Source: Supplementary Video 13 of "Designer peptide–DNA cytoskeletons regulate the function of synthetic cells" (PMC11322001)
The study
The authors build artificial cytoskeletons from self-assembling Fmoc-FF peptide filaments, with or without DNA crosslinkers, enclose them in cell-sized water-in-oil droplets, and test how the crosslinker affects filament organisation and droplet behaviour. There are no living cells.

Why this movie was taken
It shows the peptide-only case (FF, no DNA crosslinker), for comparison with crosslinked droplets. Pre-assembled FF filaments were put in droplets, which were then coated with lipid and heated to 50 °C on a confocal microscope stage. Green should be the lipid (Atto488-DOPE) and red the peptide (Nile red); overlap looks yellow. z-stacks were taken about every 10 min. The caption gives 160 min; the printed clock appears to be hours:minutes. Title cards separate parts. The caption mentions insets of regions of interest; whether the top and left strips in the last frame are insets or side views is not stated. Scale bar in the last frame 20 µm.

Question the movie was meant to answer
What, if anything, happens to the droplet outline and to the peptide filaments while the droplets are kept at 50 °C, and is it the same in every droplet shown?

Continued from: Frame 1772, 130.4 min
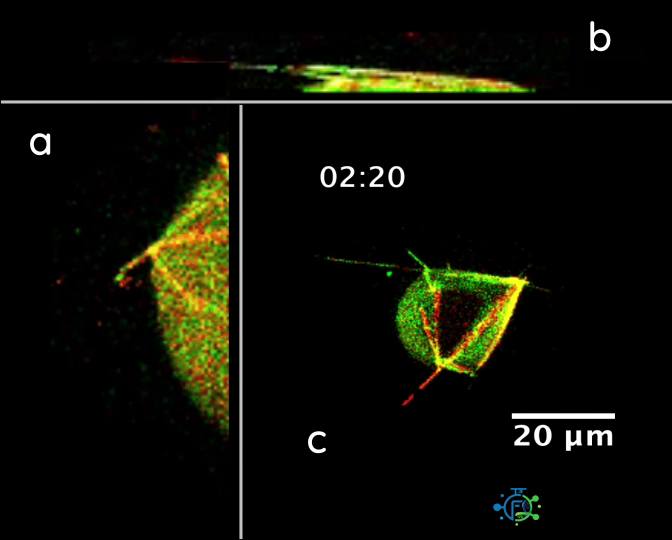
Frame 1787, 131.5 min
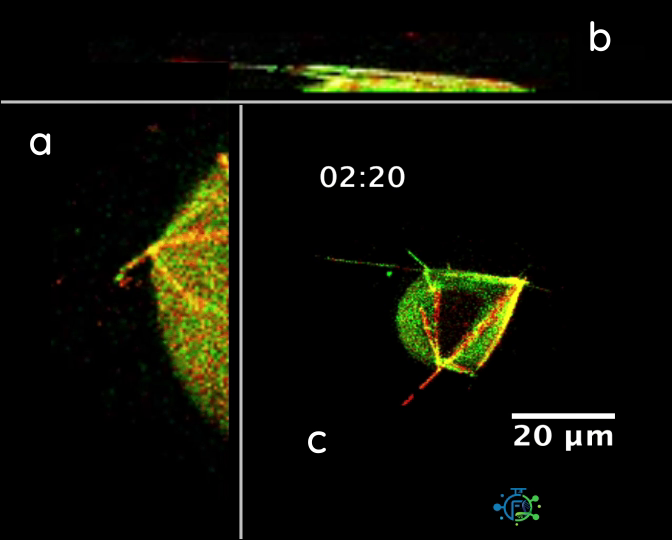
The droplets and their FF bundles do not change here: the clock stays at 02:20 and every spike and outline keeps its place, so this is one held stack with no added heating time. It cannot show whether a's spike is still lengthening or whether c's shrinkage is slowing.

The held view does show that a's spike is not simply a straight shaft. Short Nile red fragments lie beside the lipid-rich bead at its tip, on the side facing back toward the droplet. The bundle's end may have buckled into a hook as tension pulled back on its coat, or peptide may have separated from the lipid there. Movement of the spike between scans could give the same offset, so the bead is weak evidence for a coat breaking up.

In b, the sharpest step in the spike lines up with the edge of inset a, so it may be an overlay seam rather than a fracture.

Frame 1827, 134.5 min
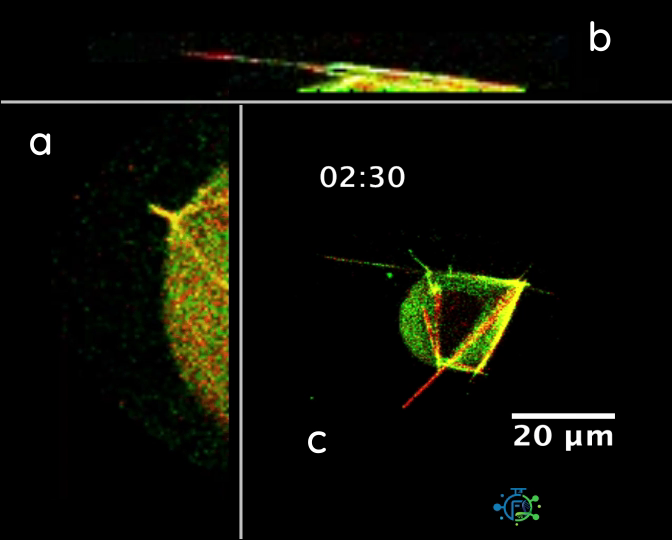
Droplet a's spike swings about its base instead of continuing to lengthen. It now projects little more than half as far and points to the other side, while the boundary beside it retreats. Peptide bundles inside appear reoriented too, with one running obliquely from the base and another along the flank, so the droplet may have rotated or its bundles may have shifted as it shrank. Tilt out of the image plane could account for the apparent shortening. Both dyes reach the tip, so the spike still appears lipid-coated, but the hook and fragments are gone, making permanent buckling or peptide detachment less likely.

Droplet b's spike now runs as a nearly continuous, straight line, tilted further from the cap and leaving it close under the lipid-rich end of the first bundle, and c's escaped spike has lost its gap without changing length. The earlier breaks were therefore probably scan or overlay effects, not fractures. Droplet c still shrinks slightly: its lower edge straightens into a sharper, bundle-lined corner with tiny projections, so some load remains there.

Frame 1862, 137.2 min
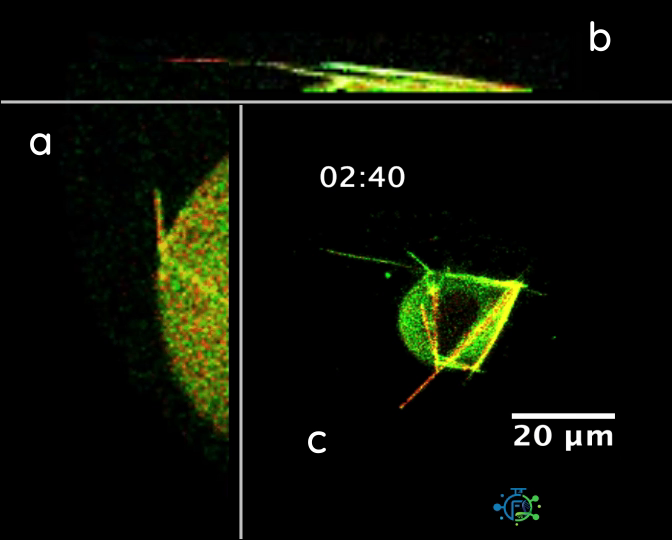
Droplet a's spike swings again and regains the length it seemed to lose. At 02:40 it projects about twice as far as at 02:30 and lies close to the retreating flank. The earlier shortening was therefore probably tilt out of the image plane. In the whole-droplet view, a's spikes on the opposite side also turn between these two stacks, but in the opposite rotational sense, so that spikes on both sides come to point roughly the same way. Rotation of the whole droplet within the image plane cannot produce that; pivoting at the bases, tipping of the droplet, or drag from flow in the oil could.

Droplet b's cap flattens further and the gap between its two bundles widens: one ends just beyond the cap, while the other bends outward into the long spike.

Droplet c's body and spike lengths barely change, but its escaped spike now shows Atto488-DOPE with the Nile red. Piercing is thus less certain. Lipid signal also rises relative to peptide on its thread, so a shift in dye balance could contribute. The 160 min record ends with a and b still rearranging.

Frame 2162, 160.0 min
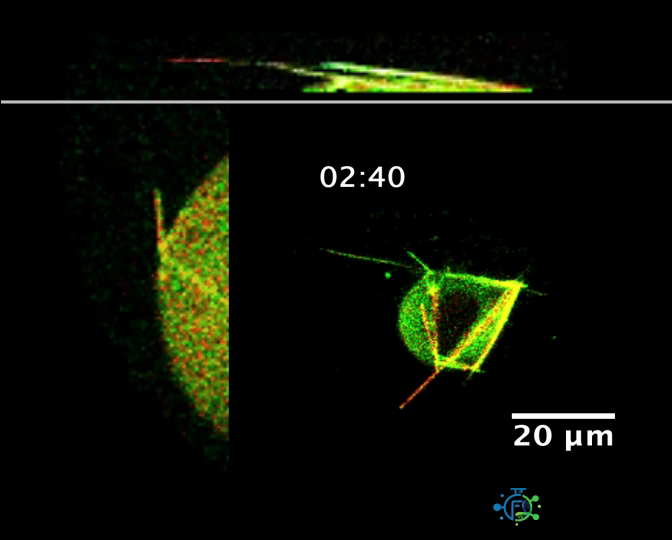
The droplets and their FF bundles do not change here: the clock stays at 02:40 and every spike and outline keeps its place while only the labels fade. The movie therefore ends without showing whether a and b would settle.

The held view shows why b's inset is poor evidence for a bare tip: the spike turns from mixed dyes to mainly Nile red where inset a's edge crosses it. In the whole-droplet view at this clock time, which no inset crosses, the spike's outer part is still dominated by Nile red, so a lipid-poor tip remains likely, though a faint coat could be missed.

Across the recorded heating, all three droplets end with bundles projecting, but c was angular from the start and spiked early, a formed a short swinging spike here and longer ones beyond the inset, and b flattened around long bundles. Droplet c's lipid-rich side is still curved opposite its straight, bundle-lined edges, so tension still seems to act where bundles do not prop the boundary. Shrinkage crowding stiff bundles remains the likeliest driver, but without an unheated or filament-free droplet here, lowered tension cannot be excluded as a contributor.

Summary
Stiff Fmoc-FF bundles and interfacial tension compete in these droplets: tension rounds the boundary and curls the bundles, while the bundles resist bending. The bundles existed when the clock started, and the smallest droplet was already angular. Its corner sharpened over the first hour, then fell back by about 4 µm between 01:10 and 01:20; by 01:30 a spike of about 10 µm stood out at the other end of its long bundle. The largest droplet bulged at a bundle end by 00:40 and grew more angular. The mid-sized one stayed nearly round but carried spikes by 02:00. All three shrank, from about 31 to 22, 49 to 42 and 55 to 52 µm across.

Part II enlarges the same three droplets: inset a is one side of the mid-sized droplet, b the upper cap of the largest, and c the smallest. In a, a short spike formed by 02:10 and then swung; in b, two bundles lay across the cap by 02:10, one running out as a long spike. Shrinkage crowding the bundles is probably the driver, but lowered tension could contribute.

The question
The movie partly answers it. It clearly shows that outlines change and bundles project: compare c at 01:00, 01:20, 01:30 and 02:40, and a at 01:00 and 02:40. All three droplets respond, but not alike. The smallest becomes wedge-shaped, with a curved cap opposite its straight edges; the mid-sized keeps a nearly round body with spikes; the largest becomes faceted with one thin projection (Part I, 02:40). Existing bundles straighten, shift or protrude; their growth is not demonstrated. The movie does not show that heat is the cause, because it has no unheated or filament-free droplets. Companion heating movies fit crowding: two large Am-A′m droplets lost only about 2% of their diameter and stayed round (Video 15), whereas small A′ droplets shrank strongly and became spindle-like (Video 14). Those are separate experiments, so this is correlation. Part II adds detail, not independent droplets, and the blank background appears masked, so neighbouring material may be missing.

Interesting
1. In c, the corner falls back before the opposite spike is seen, and spike plus inside segment total about 34 µm at 01:30, close to the 32–33 µm bundle before. This suggests that tension drove out an existing bundle rather than that it grew. I am moderately confident, since tilt affects lengths and stacks are 10 min apart. Imaging every second in 3D, with bleached marks on bundles and volume measurements, would test it.

2. Lipid coverage seems to differ between spikes: c's thread carries Atto488-DOPE, its escaped spike has little until 02:40, and the outer part of b's spike is mainly Nile red in both views. Meanwhile, lipid and peptide signals increasingly coincide within a and c. Sheathing and piercing may coexist. My confidence is low because dye balance shifts and faint coats could be missed. Covalently labelled peptide, brighter lipid and photobleaching recovery along spikes would help.

3. Spikes swing: between 02:30 and 02:40, a's spikes on opposite sides turn in opposite senses toward a similar direction. Rotation in the image plane cannot explain this; pivoting at a soft boundary, tipping of the droplet, or oil flow could. My confidence in the cause is low, because spikes must be matched across a 10 min gap. Surface fiducials, tracer beads in the oil and matched DNA-crosslinked droplets would test it.

